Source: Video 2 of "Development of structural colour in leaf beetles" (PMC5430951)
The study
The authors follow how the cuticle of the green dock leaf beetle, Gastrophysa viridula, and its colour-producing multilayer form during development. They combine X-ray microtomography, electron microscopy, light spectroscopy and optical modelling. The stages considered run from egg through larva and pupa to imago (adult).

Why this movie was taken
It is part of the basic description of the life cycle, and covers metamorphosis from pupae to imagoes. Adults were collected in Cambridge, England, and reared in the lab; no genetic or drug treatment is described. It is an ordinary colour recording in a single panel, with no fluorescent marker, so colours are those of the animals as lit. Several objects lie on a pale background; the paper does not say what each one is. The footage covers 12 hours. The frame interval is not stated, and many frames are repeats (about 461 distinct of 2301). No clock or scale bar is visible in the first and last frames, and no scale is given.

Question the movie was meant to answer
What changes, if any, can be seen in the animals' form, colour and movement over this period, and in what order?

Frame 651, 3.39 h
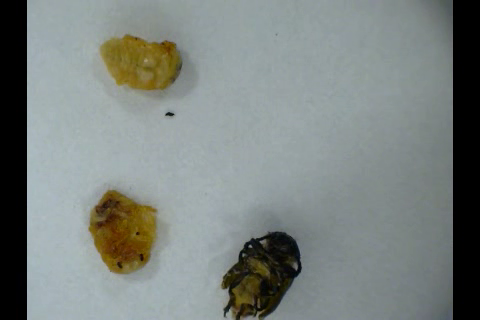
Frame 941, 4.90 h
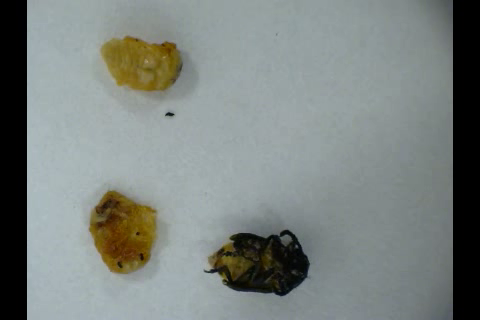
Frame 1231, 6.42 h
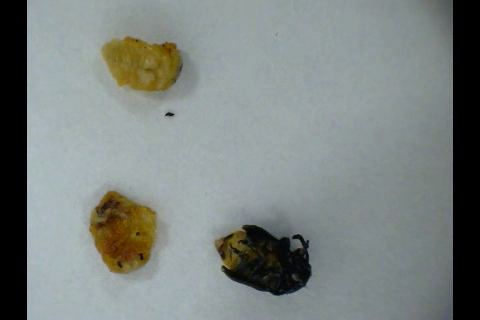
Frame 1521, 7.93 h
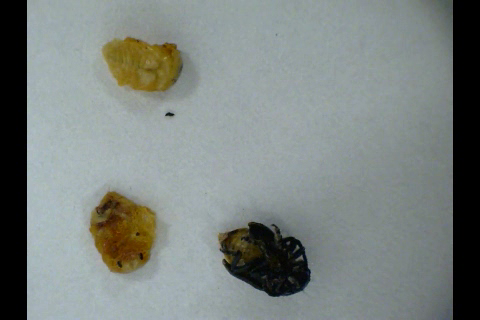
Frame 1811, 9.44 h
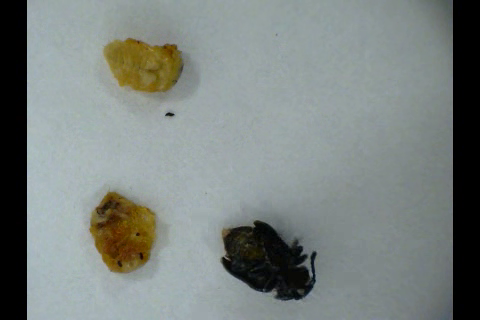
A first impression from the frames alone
Elytra and belly tan in separate episodes hours apart, with a thoracic patch between them. Seen: the elytra are yellow to olive at 3.08 h, dark by about 4.1 h and nearly black by 4.65-4.90 h, while the adjacent belly is still clearly yellow at 6.86 h. The thoracic patch is mostly dark by about 7.5 h, and the belly is almost black only by 10.45-10.96 h. The pupae keep their tone, so lighting is not the cause. Known: tanning depends on epidermal catecholamine supply and laccase activity. Inference: one circulating hormonal trigger would need region-specific delays downstream, set by laccase, precursor supply or cuticle permeability. The delay itself is well supported, but in one animal only.

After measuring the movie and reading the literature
Beetle's wing cases darken hours before its belly
In the one freshly moulted dock leaf beetle filmed, the wing cases turned from yellow to almost black within about two hours, while most of the darkening of the belly beside them came four to five hours later.

This rests on one animal: 1 of 1 beetle that emerges on film. Replicates, calibrated colour and any biochemical test are missing and cannot be supplied from these files.

A beetle leaves its pupal skin soft and pale; the cuticle then darkens as pigments form and proteins are cross-linked. The claim was that the elytra (wing cases) and belly darken hours apart, with a patch of thorax between. The order is there in the pixels.

Pronotum, antennae and legs are already dark when the film opens. The legs are freed at about 2.3 h, the animal rolls on its back, and the elytra spread, turning from folded olive to translucent yellow by about 2.9 h. They pass 10, 50 and 90% of their darkening at about 3.2, 3.6 and 4.6 h. The metasternal patch is half dark at 4.5-5.6 h, depending on the colour measure. The belly is half changed at 8.0-8.5 h and 90% changed at about 10 h. The yellow fraction of the whole body, which needs no hand placement, also falls in two steps. Paper and both stationary pale objects hold steady, so light is not the cause.

One result goes against a clean gap. Belly yellow is not flat: it drops about 9% from 5 to 7 h before falling some six times faster after 7.5 h. With wider pixel settings the 10% time moves from 7.2 h to 6.5 h and a small early fall appears. The belly half-time does not move. So the belly darkens mostly late, but a sharp late onset is not shown, and yellow tissue under thin sternites may hide some early tanning. The thoracic patch also overlaps the elytra, making this a staggered series rather than separate episodes.

The mechanism is untested. Local delays set by laccase, precursor supply or permeability remain possible, but the dark anterior parts before emergence show that not all regions wait for a post-emergence trigger. In Drosophila, bursicon acts through neurons rather than directly on epidermis.

The source paper, read in full with all five figures and its supplement, follows elytra over days and gives no order among body regions. The nearest paper opened shows that Tribolium pronotum tans before its elytra. What is left as new is the hour-scale elytra-to-belly lag in one leaf beetle, a new instance of a known kind. The animal stayed on its back with gaping elytra, so the length of the lag may be atypical. Filming several upright, newly emerged adults beside a grey standard would settle it.

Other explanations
1. Onset is similar everywhere, but bright yellow tissue under thin sternites masks early belly tanning while two-layered elytra, lying clear of the body, look dark sooner. FOR: belly yellow does fall slowly from 5 to 7 h (about 9%), and by about 10% from 3.2 to 5 h with the 450-pixel setting. AGAINST: the rate rises about sixfold after 7.5 h and the narrower settings show no net fall from 3.2 to 5.5 h. Alone about 12%; some contribution to the size of the lag is likely. 
2. Lighting, exposure or angle. AGAINST: paper and both stationary objects steady; both regions lie in the same frames. About 2%. 
3. Legs or posture covering the belly. FOR: they cause the 3.6-4.5 h dip and the low single windows. AGAINST: belly openly visible as it turns olive then dark at 8.2-9.5 h. About 3%. 
4. Stressed animal: on its back with gaping elytra to 12 h on dry paper. It does not compete with the observation but limits generality; about 25% that the lag is atypical. 
5. Structural colour: weak; both regions go near-black, with slight green on the femora only. About 1%.

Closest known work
Nearest: PMC3343089 (opened; Tribolium castaneum). Same: regions tan on different schedules, pronotum before emergence and elytra later; ventral abdomen tans after emergence. Differs: ventral abdomen is described as tanned and hardened at 3-5 d 'like the elytron', with no elytra-to-sternite lag. Left as new: an hour-scale elytra, metasternum, sternite order in one leaf beetle. 
PMC7029472 (opened; Drosophila): bursicon acts through ventral nervous system neurons, not directly on epidermis; no region order. 
PMC7717984 (opened; boll weevil): laccase2 knock-down lightens elytra and leaves ventral abdomen and thorax unsclerotised; no time course in the passages read. 
PMC13513447 (opened; Tenebrio): elytral luminance only, at 0, 1, 5, 7 d. 
PMC6719567 (opened; Harmonia): DDC knock-down reduces elytral melanin while head and pronotum keep it. 
All five were read as passages around search words, not in full. Ten searches found no closer case; older rearing literature was not searchable.

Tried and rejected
My first reading that belly yellow was flat from 5 to 7 h was wrong: a slope test with four pixel settings finds a small but real decline, so 'late onset' became 'mostly late'. Lighting drift rejected. Single-window belly half-time gave absurd values where legs crossed, replaced by the percentile measure. Pupa control in a check missed the pupae and was redone. The first 2.2 h are not usable for elytra: dorsal view, then folded olive elytra before they spread. Video 1 gives no test.

